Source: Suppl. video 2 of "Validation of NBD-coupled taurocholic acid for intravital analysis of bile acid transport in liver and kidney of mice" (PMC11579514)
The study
The authors made a fluorescent version of the bile acid taurocholic acid (3β-NBD-TCA) and filmed it by two-photon microscopy in the livers and kidneys of living, anaesthetised mice, with and without bile acid uptake carriers blocked or deleted.

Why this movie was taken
It shows the liver of a wild-type mouse given Myrcludex B, an inhibitor of the bile acid carrier Ntcp (5 mg/kg, intravenous, 30 min before imaging); a companion movie shows a wild-type liver without it. Green is 3β-NBD-TCA, injected into the tail vein (50 µg) a few seconds after recording began. Red is TMRE, a mitochondrial membrane potential marker; blue is Hoechst 33258 (nuclei); both were injected about 15 min before recording. The authors measured green signal in sinusoids (blood), hepatocytes and bile canaliculi. Single panel; printed clock runs from 0.0 to 101.0 min. Scale bar 50 µm.

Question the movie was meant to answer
With Ntcp inhibited, where in the liver does the green bile acid signal appear, and how does it change over time?

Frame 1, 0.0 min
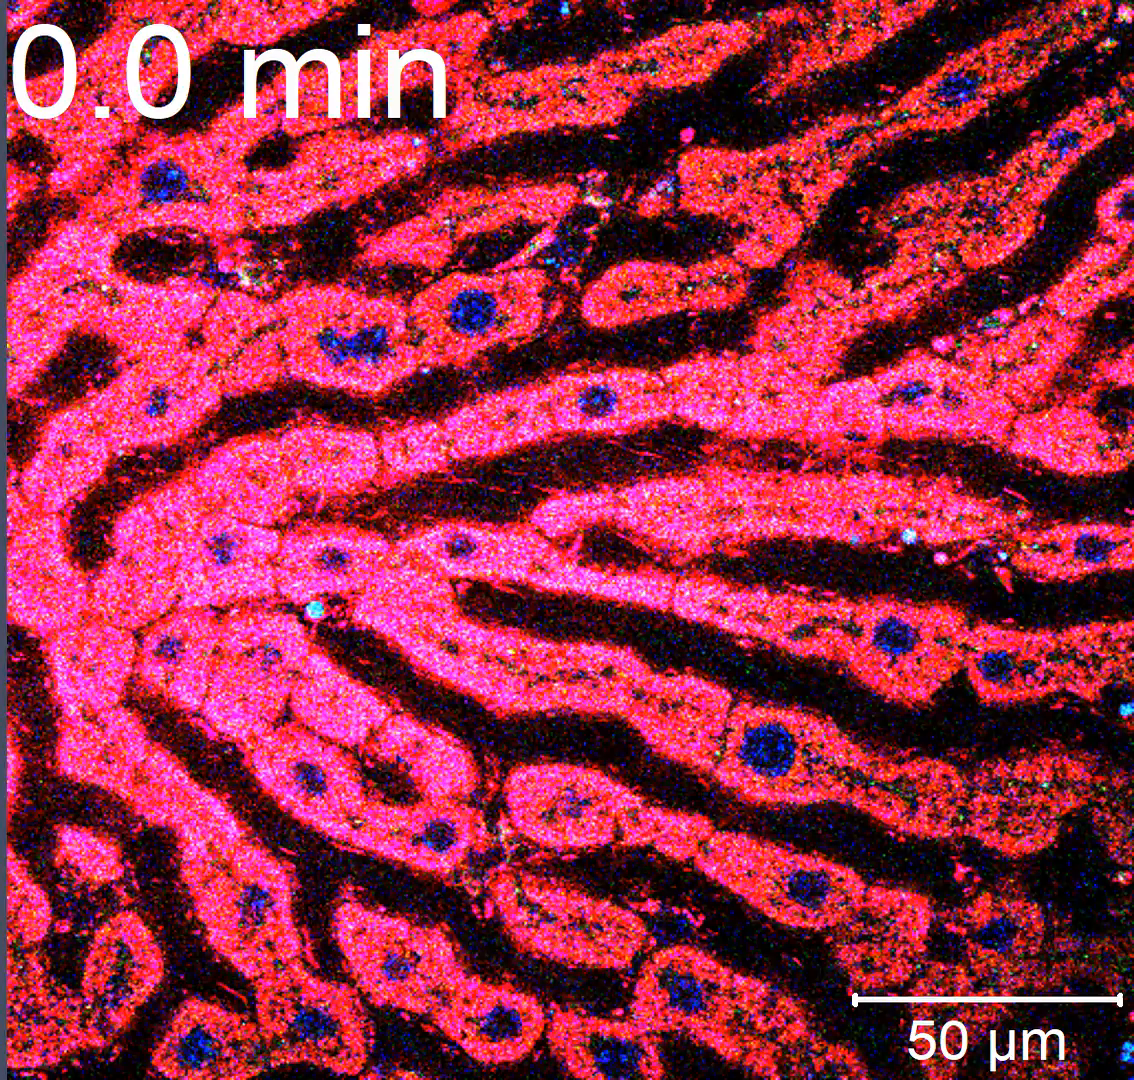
Hepatocytes stand in branching plates, mostly one cell thick, bathed by blood in the sinusoids between them. Normally, conjugated bile acids such as taurocholate cross the fenestrated endothelium, enter hepatocytes across the sinusoidal membrane mainly through sodium-driven Ntcp, and are pumped by Bsep into canaliculi, the narrow bile channels sealed between neighbouring hepatocytes. Myrcludex B binds Ntcp, so the experiment asks whether 3β-NBD-TCA now lingers in blood, and how much still reaches cells and bile, perhaps through Oatp carriers or incomplete block.

At time zero, the system is at its pre-tracer baseline. The sinusoids are dark, and neither hepatocytes nor the thin, dark seams between them, some of which probably hold canaliculi, show distinct tracer signal. The sparse bright specks are probably autofluorescent granules or non-parenchymal cells. Hepatocytes hold TMRE throughout their cytoplasm, excluding it from their Hoechst-stained nuclei, so their mitochondria are polarised and the tissue looks viable. TMRE and a second signal, possibly NAD(P)H autofluorescence in the Hoechst channel, are stronger where the plates converge, which may reflect lobular zonation, although uneven imaging depth could contribute. Open sinusoids give blood a route, but this single frame cannot demonstrate flow or Ntcp inhibition.

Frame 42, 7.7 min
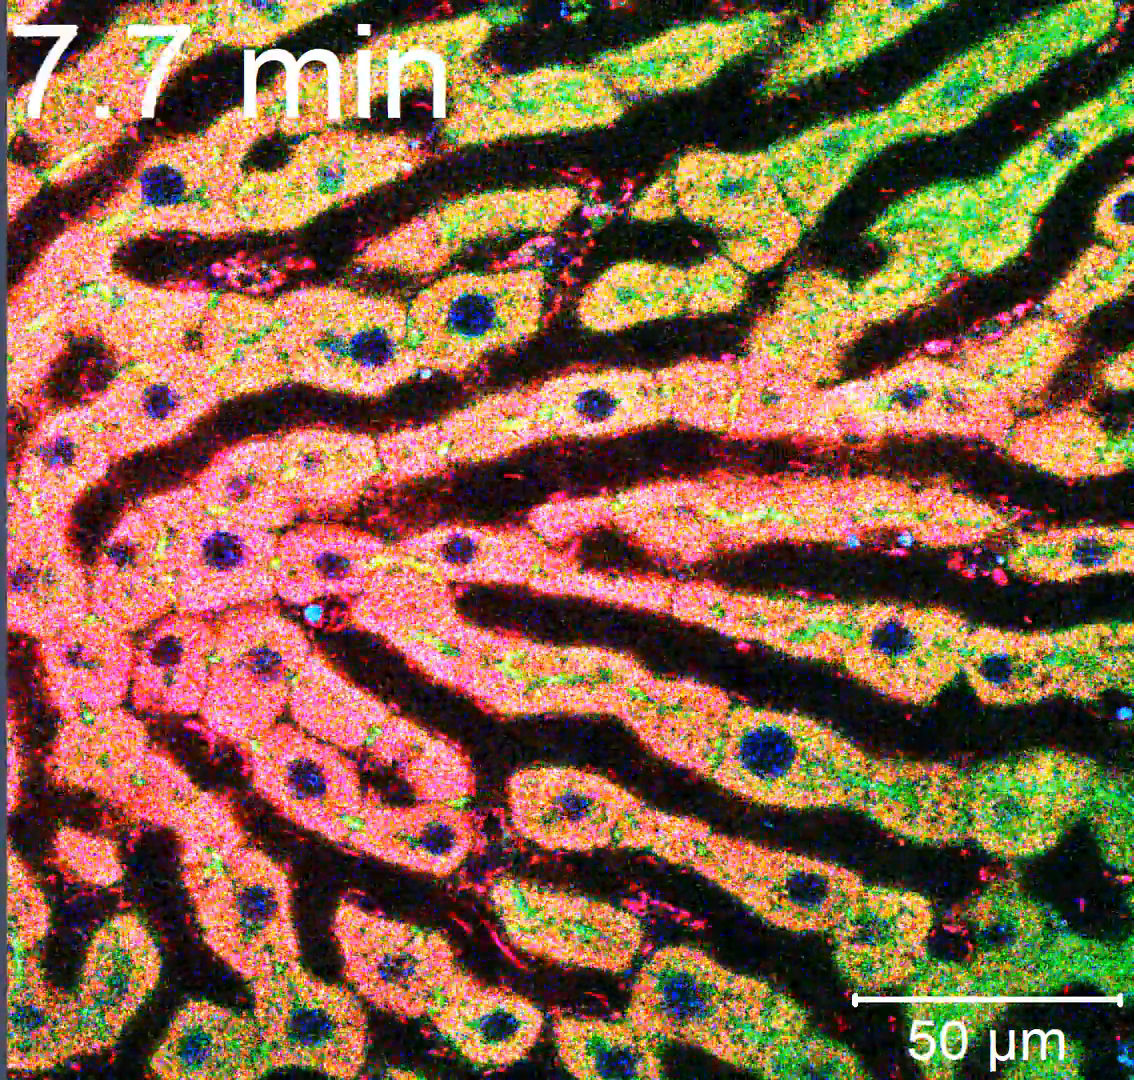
Hepatocytes take up the bile acid from blood despite Myrcludex B, so the treatment has not abolished entry. 3β-NBD-TCA reaches the sinusoids at 0.3–0.4 min, first where the plates converge and 1–4 s later about 100 µm outward along the same vessels. Blood therefore probably flows away from the convergence, which makes it the inflow (periportal) side. Hepatocytes begin loading at once: by 0.7 min they have made about a third of their eventual rise. They peak at 3–4 min, with nuclei mostly spared, while sinusoidal tracer has fallen by about half at 3.0 min and three quarters at 7.7 min. Blood clears no faster in the untreated companion liver, so a second route must suffice. Oatp carriers are likely: in the companion liver lacking Oatp1a/1b and given Myrcludex B, hepatocytes barely load and blood stays rich in tracer.

Export is now becoming visible. From 3.0 to 7.7 min, narrow tracer-rich lines sharpen along the middles of the plates while cytoplasmic signal eases, consistent with secretion into canaliculi, probably by Bsep. This supports identifying some earlier dark seams as canaliculi. Downstream hepatocytes, far from the convergence, load most, suggesting zonal differences in uptake or export. TMRE persists, so mitochondria remain polarised.

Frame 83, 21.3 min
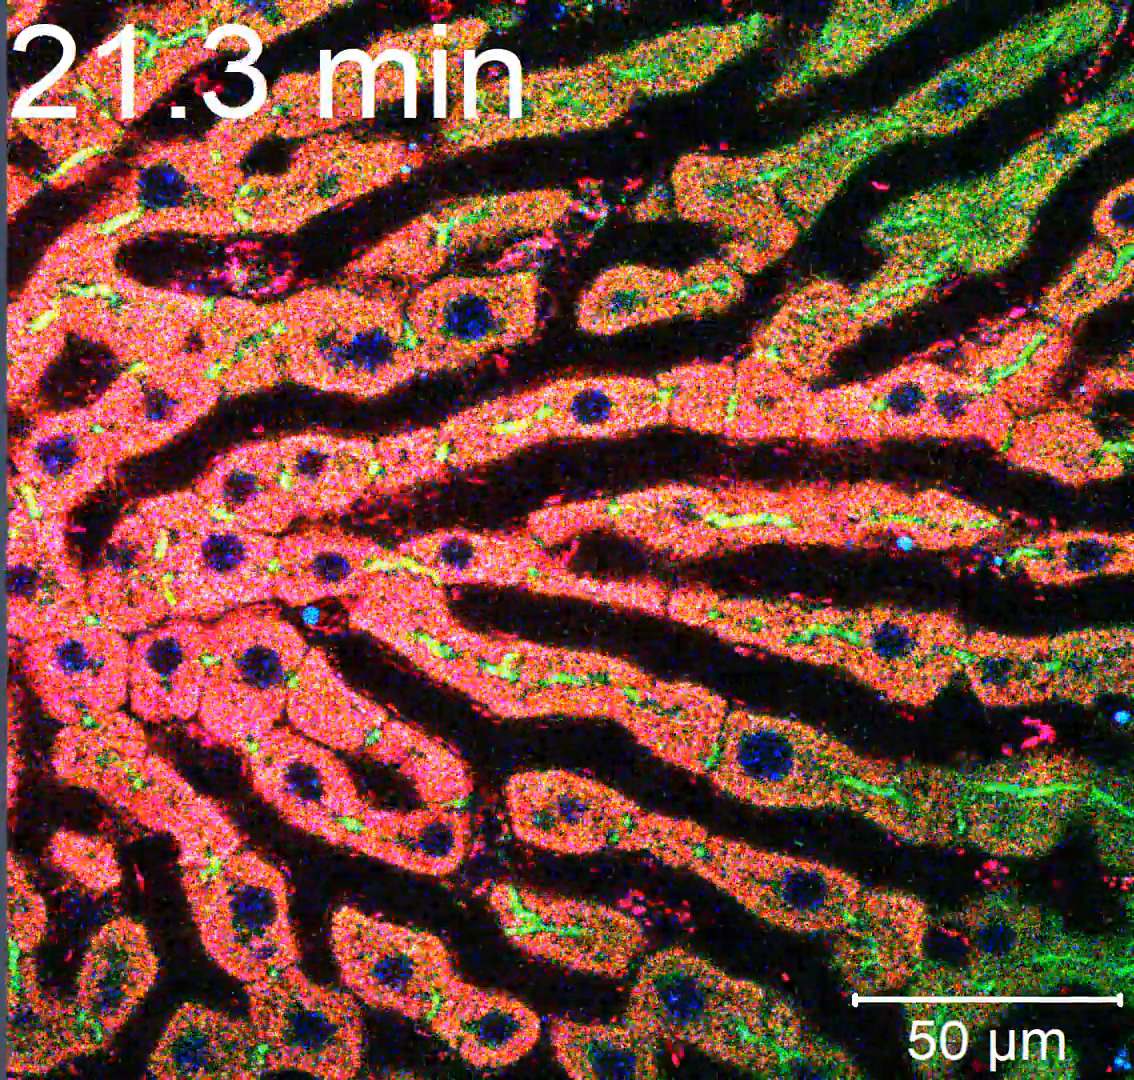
Hepatocytes are now emptying into bile. From 7.7 to 21.3 min their cytoplasmic 3β-NBD-TCA falls to under half of its peak rise above the pre-injection level, while the canaliculi stand out more and more against it, as lines where the section runs along them and dots where it probably cuts across. Bleaching alone would dim cells and canaliculi together, so this opposite trend favours transport. Export into a more tracer-rich lumen fits ATP-driven pumping, probably by Bsep, so bile secretion continues even with Ntcp targeted upstream.

The sinusoids decline to almost their pre-tracer level, with no visible return of tracer to blood, although a small, quickly diluted efflux could escape detection. Canaliculi persist as narrow tracks without obvious widening or leakage, suggesting intact seals and no marked bile stasis; bile flow itself is not resolved.

Hepatocytes far from the plate convergence had the larger load and lose the most, so by 21.3 min their tracer signal is about level with that of cells near it. They still look tracer-dominated because they hold less TMRE. Some of their canaliculi become distinct only by about 17–19 min. TMRE eases slightly, mainly in these far cells, but mitochondria are still polarised.

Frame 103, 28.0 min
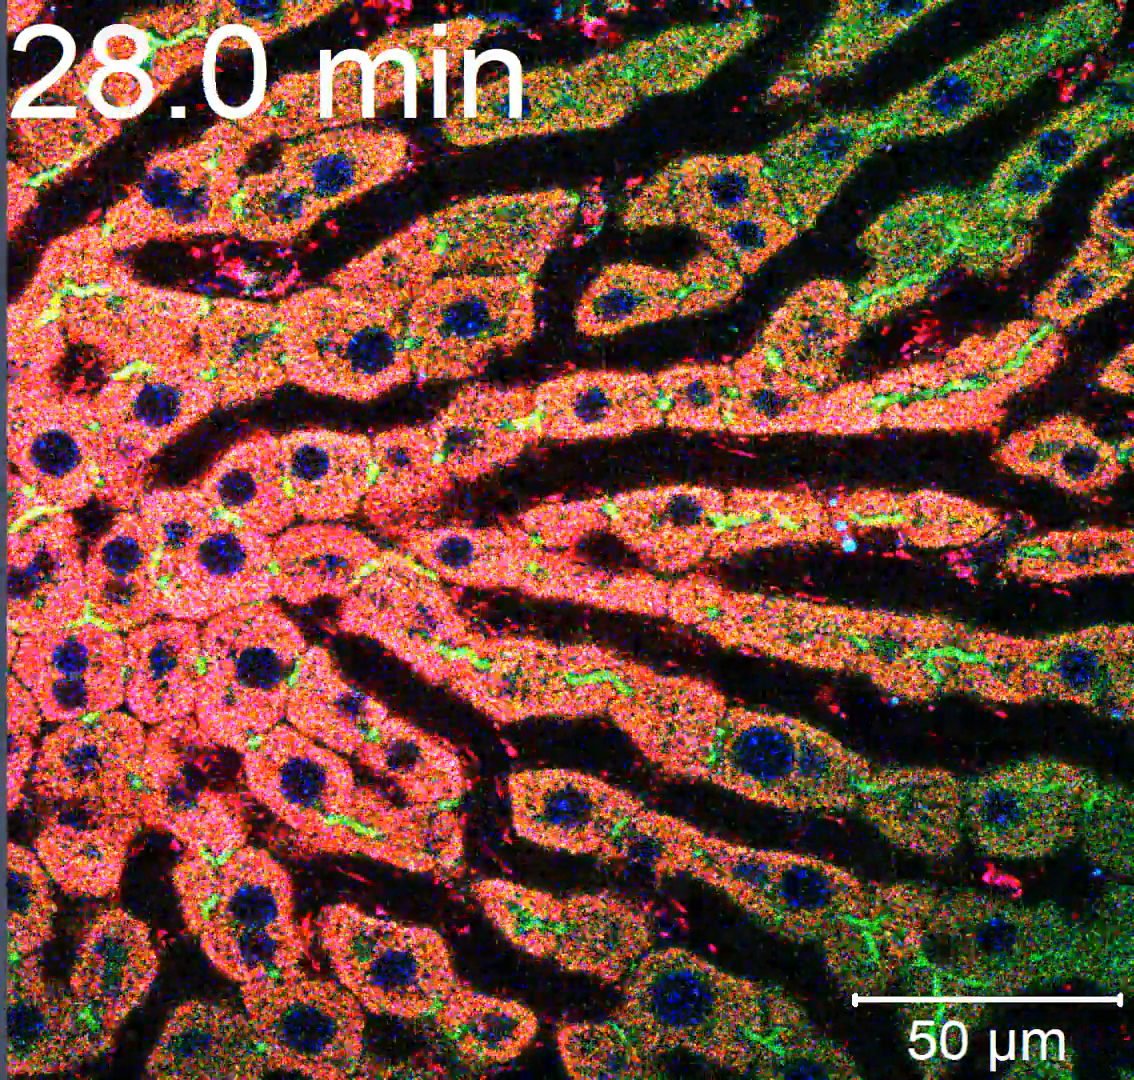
Hepatocytes have almost stopped losing 3β-NBD-TCA. Cytoplasmic tracer changes by only a few per cent over these 6.7 min, the small loss being mainly in the cells far from the plate convergence, which now hold about as much as those near it. Canaliculi remain narrow and tracer-rich, and sinusoids stay dark, so secretion may be continuing slowly from a small exportable pool. The slow change fits export lagging well behind the initial rapid uptake. The focal plane shifts by 28.0 min, so newly exposed canaliculi and nuclei, including pairs in binucleate hepatocytes, are not evidence of new growth or filling.

In one sinusoid, a TMRE-rich body travels about 35 µm toward the convergence between 21.3 and 27.0 min, roughly 6 µm/min. It moves far slower than flowing blood cells and against the direction in which the tracer bolus spread, so it is probably a leukocyte crawling along the vessel wall; some of the bright specks noted earlier are therefore mobile cells. Hepatocyte TMRE persists, showing mitochondria still polarised.

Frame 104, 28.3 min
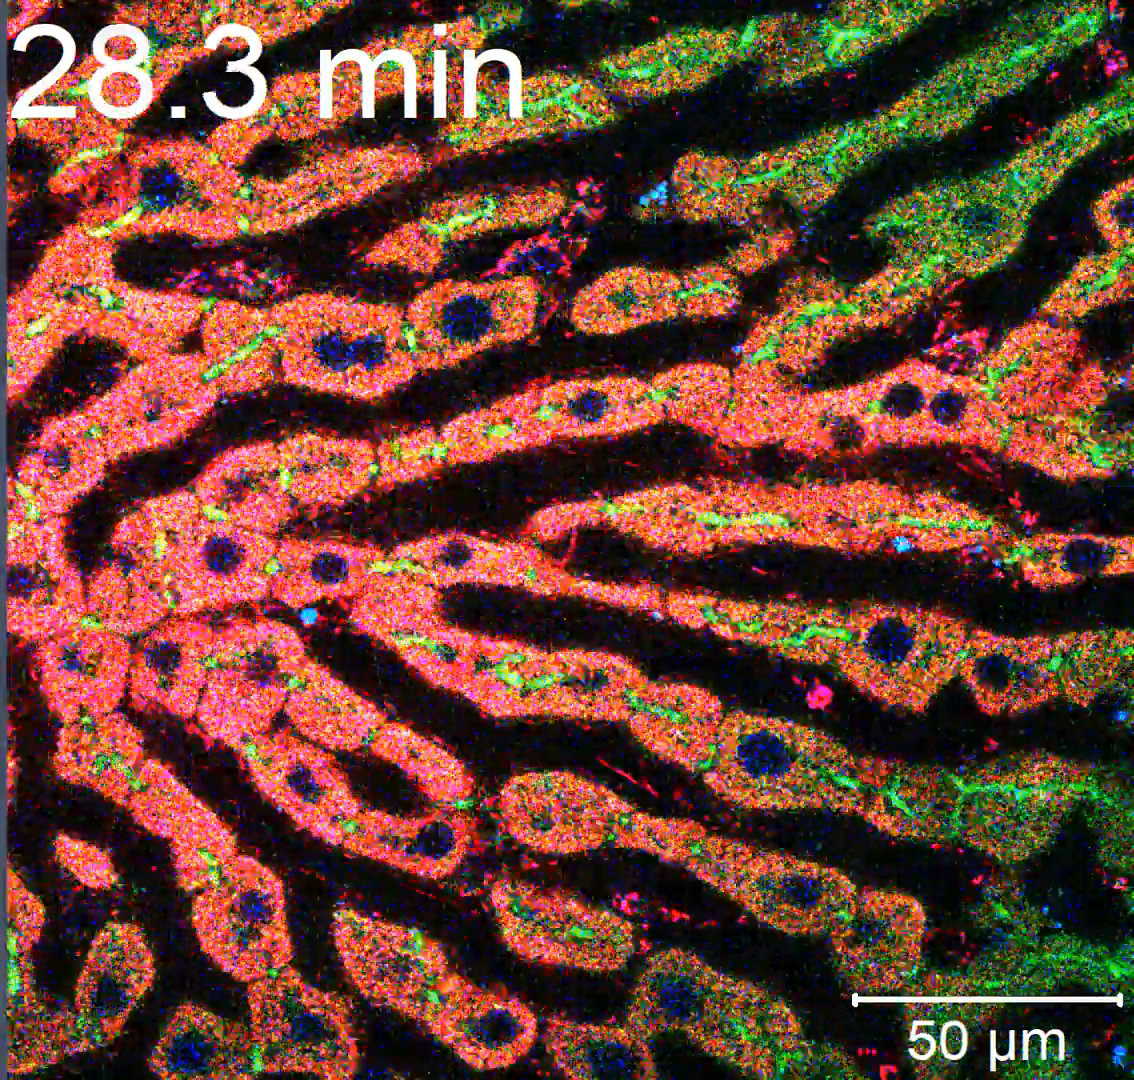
The hepatocytes did not rearrange in these 0.3 min. The tissue moved relative to the focal plane, probably by less than one hepatocyte diameter, since several cells keep their nuclei in view while neighbours lose theirs. Sinusoids that seem to open or lengthen, and canaliculi that appear or vanish, are therefore the same network cut at another depth, not dilation, filling or emptying.

The new section does show that the tracer's distribution is not peculiar to one plane. Here too, hepatocytes hold a residual cytoplasmic pool of 3β-NBD-TCA, canaliculi between them are richer in it, and sinusoids are dark. Cells far from the plate convergence again have much less TMRE but a similar tracer signal, so their tracer-dominated look comes mostly from their low TMRE rather than from a larger residue; zonation or uneven depth could explain the TMRE difference.

The compact crawling cell stays in view on both sides of the shift, but the irregular TMRE-rich cells, probably Kupffer cells or other leukocytes, cannot be compared across it. Cytoplasmic and canalicular intensities on either side should not be read as transport rates.

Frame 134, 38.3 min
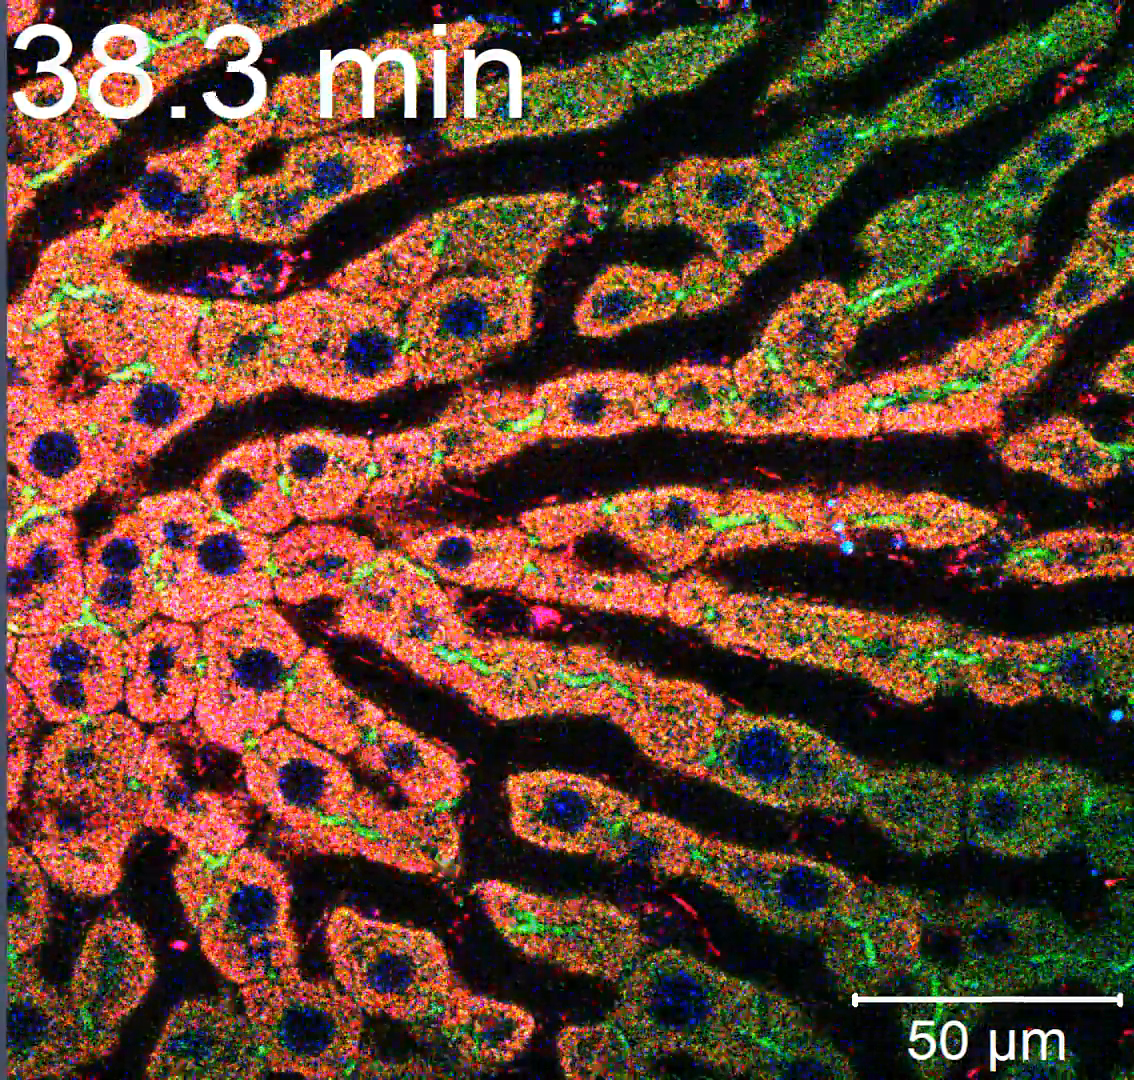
The hepatocytes are in a slow phase of clearance. They keep a residual cytoplasmic pool of 3β-NBD-TCA, now similar across the plates, beside narrow, tracer-rich canaliculi. When similar depths recur (about 30 and 35–37 min), any further cytoplasmic loss is too small to separate from depth effects. Sinusoids remain dark, so there is still no visible reflux into blood or sign of bile stasis. TMRE fades gradually, more in cells far from the convergence, but persists in all hepatocytes, so mitochondria remain polarised. Sinusoids narrow, reopen and narrow again as the focal depth shifts back and forth; the paired nuclei appearing near the convergence belong to newly sectioned binucleate hepatocytes, not dividing ones.

Sinusoidal cells show two behaviours. A compact TMRE-rich cell travels about 50 µm toward the convergence in 10 min, roughly 5 µm/min and against the presumed blood flow, strengthening the case for a crawling leukocyte. A second one appears just ahead of it at about 31 min and the two touch by 33.7 min, so the later part of the path could belong to either. An irregular TMRE-rich cell in another sinusoid stays put and is probably a resident Kupffer cell.

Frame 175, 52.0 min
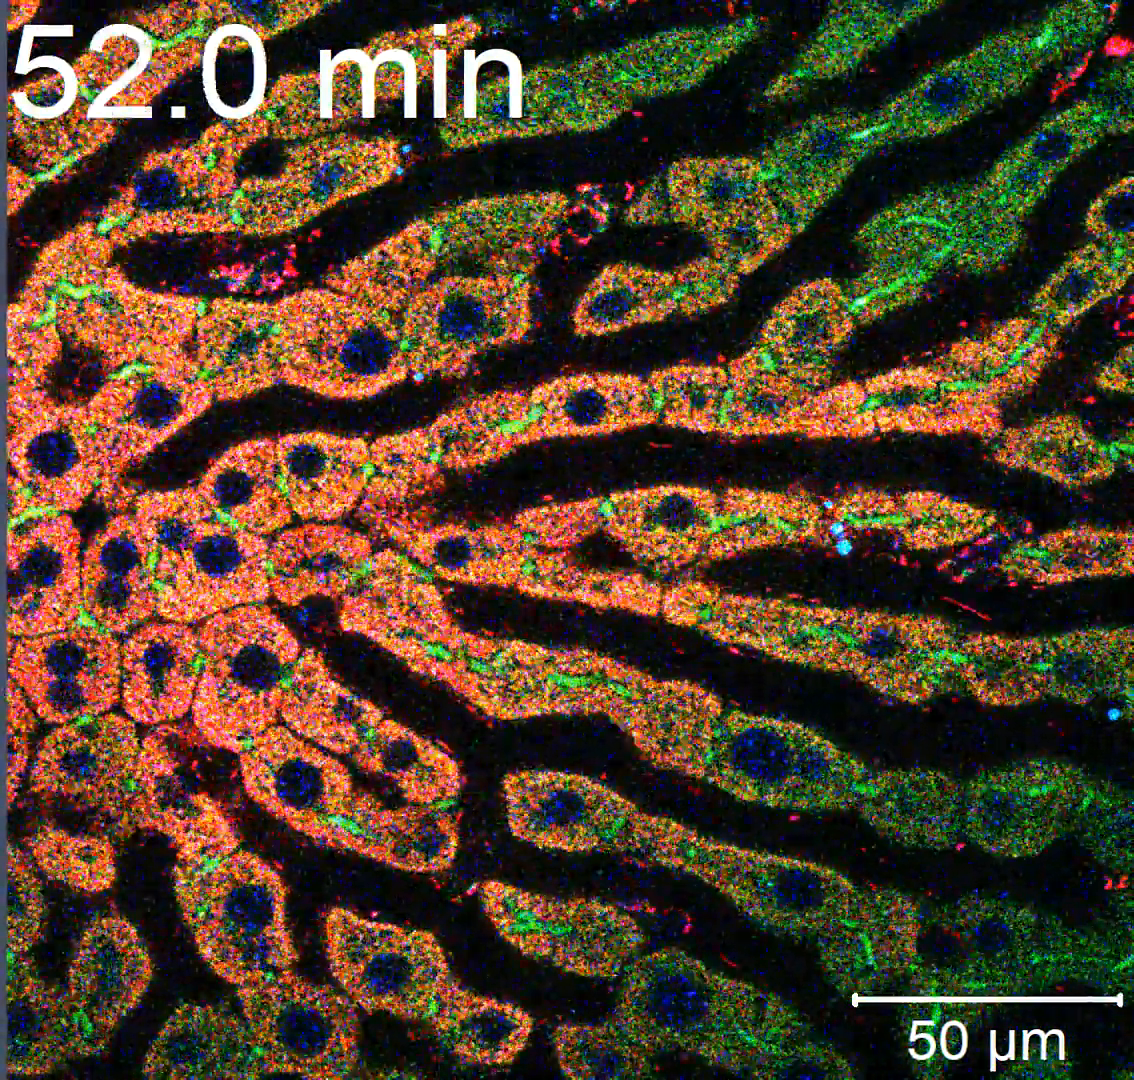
The hepatocytes have reached a near-plateau in clearing 3β-NBD-TCA. Tissue depth shifts between about 40.7 and 45.3 min, then largely returns, so 38.3 and 52.0 min can be compared in many of the same cells. Over nearly 14 min, their cytoplasmic pool changes little, and narrow canaliculi keep much the same tracer-rich course. Slow ongoing export, intracellular binding or some re-uptake could maintain this residue, and persistent signal alone cannot show net secretion. Sinusoids stay dark, with no visible reflux.

TMRE weakens modestly at the matched depth, so cells away from the convergence look relatively richer in tracer without evidence of new uptake. The broad, graded decline probably reflects dye loss, bleaching or residual depth difference, though slight depolarisation is possible; cells remain intact.

The crawling leukocyte advances another 15–20 µm toward the convergence by 43.0 min, then leaves the section. Irregular TMRE-rich sinusoidal cells stay put, supporting their identification as Kupffer cells.

